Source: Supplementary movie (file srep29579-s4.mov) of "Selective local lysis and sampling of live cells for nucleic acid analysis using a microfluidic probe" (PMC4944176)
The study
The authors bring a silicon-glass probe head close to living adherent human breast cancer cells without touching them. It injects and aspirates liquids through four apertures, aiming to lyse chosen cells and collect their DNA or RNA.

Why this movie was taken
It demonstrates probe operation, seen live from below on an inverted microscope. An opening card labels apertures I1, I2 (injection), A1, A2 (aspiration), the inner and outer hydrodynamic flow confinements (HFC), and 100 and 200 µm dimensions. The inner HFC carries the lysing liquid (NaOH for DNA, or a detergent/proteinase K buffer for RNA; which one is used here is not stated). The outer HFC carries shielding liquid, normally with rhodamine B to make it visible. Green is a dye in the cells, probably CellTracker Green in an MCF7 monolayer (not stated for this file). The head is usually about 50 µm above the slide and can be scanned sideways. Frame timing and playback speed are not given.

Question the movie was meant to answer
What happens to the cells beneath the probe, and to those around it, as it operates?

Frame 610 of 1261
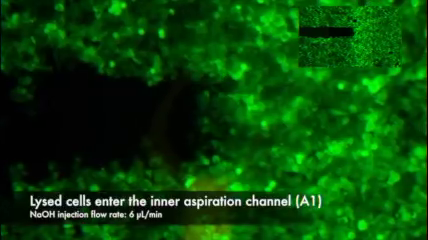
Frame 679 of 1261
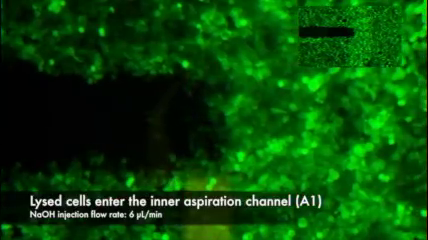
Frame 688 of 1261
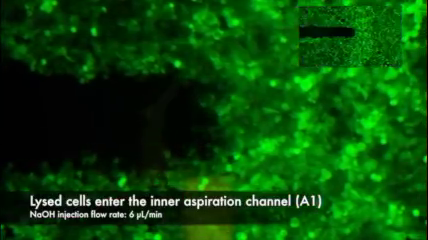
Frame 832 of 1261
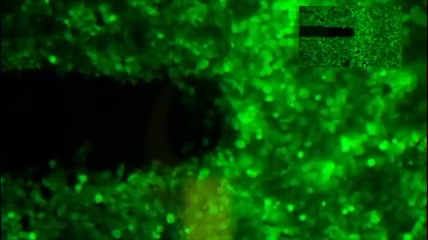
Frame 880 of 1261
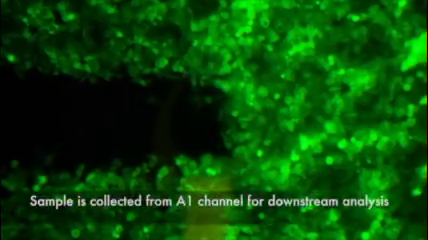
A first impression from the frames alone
Steady transport gives clearance in discrete rounds rather than a steady front. The sheet moves steadily, yet the front repeatedly drifts with it, dims, becomes perforated and clears in groups (around 577, 739-772, 1030-1072 and 1141-1163). Some rounds occur with the arc nearly still (610-679). Cells may fail as mechanically coupled patches: cadherin contacts hold dying cells until enough neighbours or attachments give way, and then the group peels. Independent dose thresholds should produce a rough but nearly stationary front. Pump pulsation is the main rival explanation.

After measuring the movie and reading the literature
Cell layer clears unevenly, not in proven rounds
As a cancer-cell layer slides steadily under a stream of lysing liquid its visible edge jerks back and forth, but at the jerks cells are not removed measurably faster than usual, so there is no proof that whole groups of cells fail in rounds.

A green MCF7 layer is carried beneath a probe that injects NaOH into a small confined pocket. The first reader saw the cleared edge move in rounds under steady transport and proposed that junction-coupled patches fail together.

The test that this needs first came out against it. If cells go in rounds, more area should clear at the jumps. Only 5 or 6 of 12 jumps, depending on threshold, had a clearing rate above 1.25 times the mean, and the average rise is not above shifted controls (p about 0.3). The size of the cleared patches and the share of the front involved were also close to ordinary times. A second needed test, a layer without cell contacts, cannot be run.

What is seen is real but modest. The sheet moves at 0.865 px per frame without slow-downs until about frame 1205. A threshold front drifts with it and snaps back by 6-20 px at irregular times. In three sequences picked by eye, strings of cells fold and leave together. The front is grainier than independent units 8 px wide would make it (p = 0.0125) and fits units near 12 px, about 26 µm; that size was fitted, not predicted. Even so, the model fails along the flow direction, where removal delays stay correlated at 15-20 px above the 12 px limit. So neighbours do share fate over a short range. Whether they share junctions, dose, shear or thickness is untested. Upper and lower thirds of the front are not synchronised.

Pump pulsation gains little: the front has no significant period, although the arc has a weak 65-frame peak. A link between front and rhodamine arc looked strong as a correlation (r = 0.61, arc later by about 20 frames). It weakens without the largest events, and the arc moved right after only 6 of 13 jumps, as at random times. I do not claim it.

The nearest paper is the source itself. Supplementary Fig. 3c already shows patchy removal in a stationary footprint and suggests gap and shear changes; the text mentions slurry disturbing the flow; Fig. 3b, 5a and 6c show ragged edges. The scan-front statistics are not there, and eight searches found none elsewhere. With one movie and 12 testable jumps a small burst cannot be excluded. The finding is largely ordinary: an uneven edge in a narrow lane.

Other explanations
(1) Cadherin-coupled patches failing in rounds (0.1). For: 3 strand sequences by eye; excess over 8 px units; y correlation to about 20 px. Against: no extra clearing at 12 jumps (p about 0.3). The needed tests, a calcium-chelated or cadherin-poor layer, cannot be run here.
(2) Clearance-flow feedback (0.15). For: the trailing rhodamine arc lags the front by 18-21 frames, r = 0.61, 0 of 500 surrogates. Against: the arc moved right after only 6 of 13 jumps (baseline 48%), by over 2 px in 5 of 13 (baseline 28%), mean 1.1 px against 0.4, p = 0.29; event-averaged arc had not moved by +18 frames (-2.2 against -2.7 px); 460-1095 gives r = 0.43-0.48, p 0.006-0.064; 780-1095 is not significant and its best lags are negative at two thresholds. An opposite correlation (-0.40) at -30 frames leaves direction open.
(3) Pump pulsation (0.07). Against: no significant front period, interval CV 0.34, syringe pumps. For: arc peak at 65 frames, p = 0.013, and the front's strongest peak at the same period.
(4) Stage steps (under 0.02): a check.
(5) Brightness as cause of late loss (under 0.05): r = 0.20 with delay, column r = -0.01. Compression cycle: jumps at all phases. Threshold choice as contributor to the jump appearance: likely, since cleared area does not follow it significantly.

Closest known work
PMC4944176 (source, opened) is nearest: patchy removal in a stationary footprint and a suggested gap/shear feedback. What is left as new is small: the front position, grain and event statistics during a steady scan, with a negative result for rounds.
PMC10557764 (opened, keyword passages): trypsin plus shear; analyses isolated cells only, to avoid inter-cellular mechanics.
PMC6934480 (opened, keyword passages): trypsin flow focusing on a fibroblast monolayer; no clearance dynamics in those passages.
PMC4853442 (opened, keyword passages): microfluidic probe on an MCF-7 monolayer for hybridisation; no clearance dynamics in those passages.
PMC12074402 (opened, keyword passages): suction extraction of adherent cells.
PMC4500946 (abstract only): two-aperture probe flow theory.
Eight searches (18-20, 23, 24, 30, 31, 34) found no report of intermittent clearance under a scanned probe.

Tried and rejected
Stage stepping (4). Brightness cause (8, 17). Top-bottom synchrony (21). Front periodicity (21, 27). Compression cycle (27). Shuffled cluster delays: observed front SD and rate within null, p = 0.15-0.43 (14). Bursts of cleared area at jumps: not significant, 5 or 6 of 12 (39); footprint of jumps close to baseline (37). Arc response per jump: 6 of 13, not significant (37), which overturns the weight given earlier to the r = 0.61 correlation; one noisy arc tracker also lost that correlation (32). A check's front-SD column was dominated by window edges and was recomputed in 21. Optical flow at the front (2.2-2.5 px per 6 frames against 0.4 in intact sheet) is confounded by the receding edge and not used (22).
Limits of the tests: jump times come from a fixed-threshold averaged profile, while the loss maps use a per-pixel threshold; both relative and absolute maps were tried.

